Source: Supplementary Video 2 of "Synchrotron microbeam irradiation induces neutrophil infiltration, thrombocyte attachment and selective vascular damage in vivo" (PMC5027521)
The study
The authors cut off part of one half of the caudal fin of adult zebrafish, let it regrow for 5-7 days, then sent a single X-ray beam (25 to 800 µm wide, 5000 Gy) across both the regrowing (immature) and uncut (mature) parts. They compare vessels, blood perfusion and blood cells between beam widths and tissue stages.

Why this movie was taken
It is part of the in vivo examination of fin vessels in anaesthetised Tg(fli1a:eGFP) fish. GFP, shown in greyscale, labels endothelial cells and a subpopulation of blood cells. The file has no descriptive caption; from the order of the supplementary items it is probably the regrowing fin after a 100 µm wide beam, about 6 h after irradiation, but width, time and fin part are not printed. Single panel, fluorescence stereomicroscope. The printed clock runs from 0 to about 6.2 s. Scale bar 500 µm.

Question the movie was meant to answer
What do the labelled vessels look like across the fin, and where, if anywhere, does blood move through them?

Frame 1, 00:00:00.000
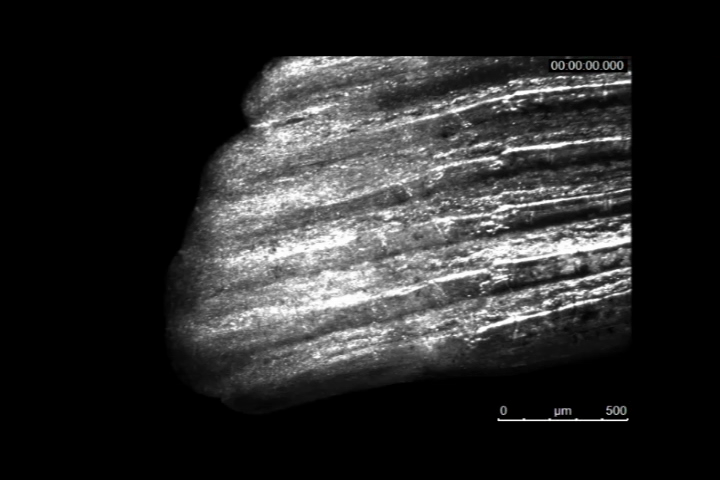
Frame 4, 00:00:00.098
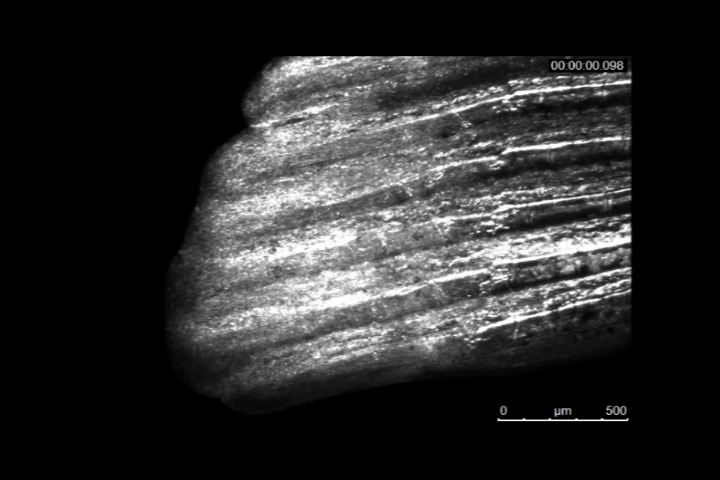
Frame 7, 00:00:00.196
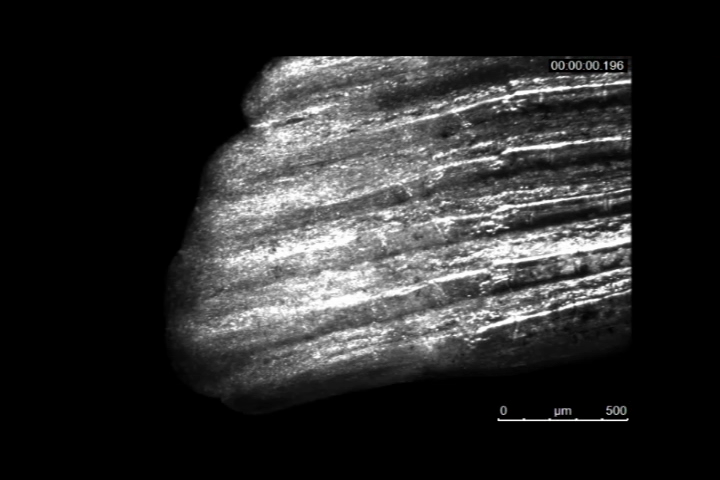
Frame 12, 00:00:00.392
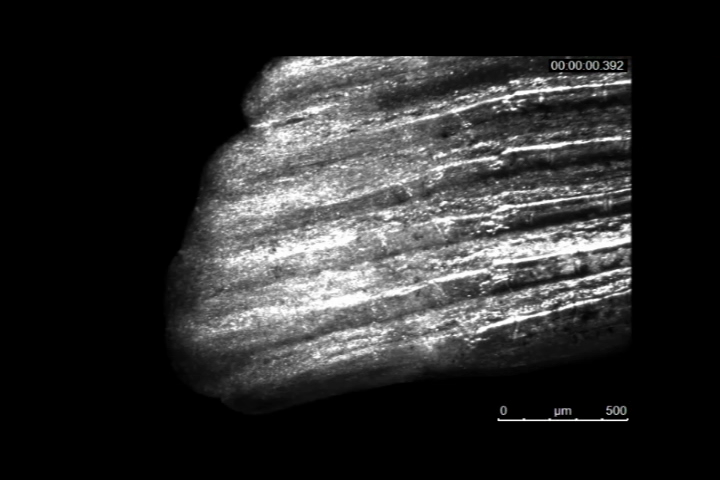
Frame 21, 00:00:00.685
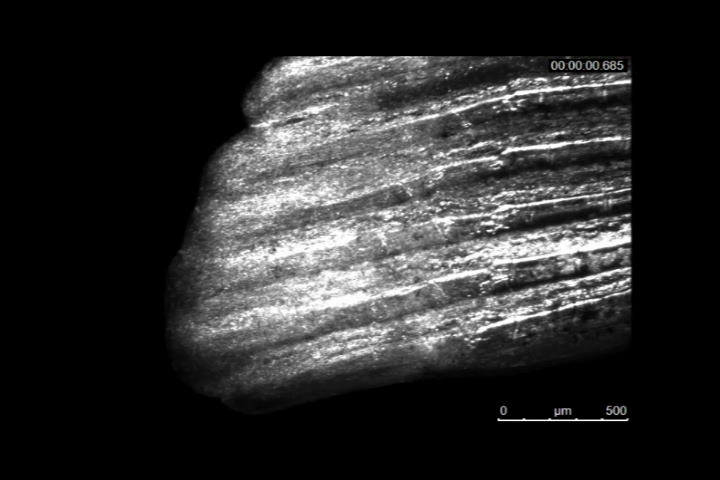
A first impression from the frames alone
A dense labelled vessel network persists without detectable blood transport. The frames show strong fli1a:eGFP signal almost to the tip while its speckle stays in place, beside channels with obvious streaming. Vessel presence and vessel function are therefore separated: an anatomical count of GFP vessels would call this region vascularised. Regenerates of 5-7 days are known to have perfused vessels behind a poorly perfused sprouting rim, so stillness over such a broad zone is unexpected. It suggests that perfusion fails before endothelium disappears, if the movie is indeed from about 6 h after irradiation.

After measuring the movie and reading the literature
Blood stops at beam, vessel label remains beyond
In one regrowing zebrafish fin hit by a thin X-ray beam, none of the flowing channels we counted carries visible streaming past the beam, while the fluorescent vessel label stays bright almost to the fin tip; the authors made this movie to show that loss of flow.

Untested first: no recording before irradiation, no unirradiated regenerate, no tracer and no later recording of these vessels are available, so cause and fate rest on the paper.

What is seen is clear. Of 17 flowing streaks in this one fin, none extends past x=430. Fifteen channels stream at x=480 and nine at x=445, but none from x=420 to the tip, although the silent zone is the brighter one. The edge is nearly straight, with 29 µm scatter over 21 of 25 bands. Kymographs show slanted tracks proximally and vertical bands distally. Real flow added to the still zone was detected at full and half contrast and mostly at one fifth; fainter flow would be missed.

Some results go against complete stillness. After drift was removed, 16 small spots beyond the beam and three inside it still changed slowly, and at half the threshold one weak channel reaches x=395. The safe wording is 'no visible streaming', not 'no transport'. The outer label is granular and less aligned, so calling it an intact network is partly inference.

A straight edge that ignores rays points to the beam. The supplement confirms it: SI 5 is a still of this movie with the beam drawn at about x=400-427, directly beyond the flow front, and the amputation at x=481-508, which blood passes. Its legend says that discontinued vessels cause defective perfusion distal to irradiation. In the mature fin, 18 and 11-13 channels stream on either side of its marked beam, though they thin to 2-4 near the tip. Normal regenerates have a hardly perfused front (PMC4780710), which may account for the outermost rim but not a straight-edged zone of 0.7-1.0 mm.

The paper reports the finding. The text gives 13.47 ± 9.52% perfusion at 100 µm, 6 hpi; Fig. 5B plots it with n=3; SI 4 shows cut arteries and cells adhering in veins; Fig. 3P draws vessels with flow crossed out. It also says microbeams leave no prominent gap in the GFP network. Figs 1, 2 and 6 add geometry, adhesion and sections, none at 100 µm.

The reading that perfusion fails 'before endothelium disappears' needs narrowing. At 6 hpi label is present and streaming absent. At this width the paper then finds recovery: about 88% of rays perfused at 48+ hpi, vessels still labelled, distal damage minor. Stillness over a broad zone is expected once inflow is cut. The observation is real, but it is the authors' own illustrative result; only its depth, straight edge and slow spots are unreported.

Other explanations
1. Normal poorly perfused sprouting rim, about 4%. For: PMC4780710 calls the distal front 'hardly perfused' at 5 dpa. Against: zone 0.7-1.0 mm deep, straight edge at the marked beam, controls perfused to the tip. May hold for the outermost rim. Decisive test (unirradiated regenerate movie) not available.
2. Flow present but undetected through haze, depth, compression or contrast, about 4%. For: flow at 5-10% contrast is mostly missed. Against: at 20% or more it is found; 0 channels continue past the step at thresholds 6 and 4.
3. Slow creep in some outer vessels alongside the main block, about 30%. For: 16 slow spots beyond the beam, one weak channel at half threshold. Against: no kymograph streaks distally in the 6 lines drawn. Compatible with the main explanation.
4. Much outer GFP is fragmented endothelium, stationary fli1a+ cells or haze rather than a network, about 25%. For: granular texture; 'fragmentation damage' yes at 100 µm. Against: SI 4 shows continuous vessels beside the beam.
5. Amputation-plane block, under 1%: flow passes it.
6. Frozen or spliced frames, under 1%: the same frames stream proximally.

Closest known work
Nearest: PMC5027521 (source, opened in full): same movie and same claim. What is left as new: only the measured depth (0.7-1.0 mm), the straightness of the front and the slow spots beyond the beam, all descriptive.
PMC8123803 (passages opened): reviews CAM work where 200-300 Gy peak microbeams destroyed immature vessels, with perfused valleys and vascular disruption on FITC-dextran at 6 h; cites the zebrafish study. Different: CAM, beam arrays; no downstream unperfused plexus in the passages read.
PMC4780710 (passages opened): unirradiated fin regenerates, distal front 'hardly perfused', vascular density says nothing about perfusion.
PMC3795766 and PMC4401640 (search openings only): flow and endothelial rearrangement in vessel pruning; not radiation.

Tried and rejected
Duplicated frames: 110 of 176 removed, result stands. Saturation: 0.18% of values. Drift: at most 0.28 px distally; regressed out, slow spots fell (for example 4.4% to 2.8% of pixels at x=350-399) but did not vanish. Low sensitivity: tested with added flow. Lower thresholds: 4 gives 0 distal channels, 3 gives one up to x=395. Amputation plane: rejected by position. Lag-1 autocorrelation map: strong slow signal only near the beam. First registration script failed and was rerun.

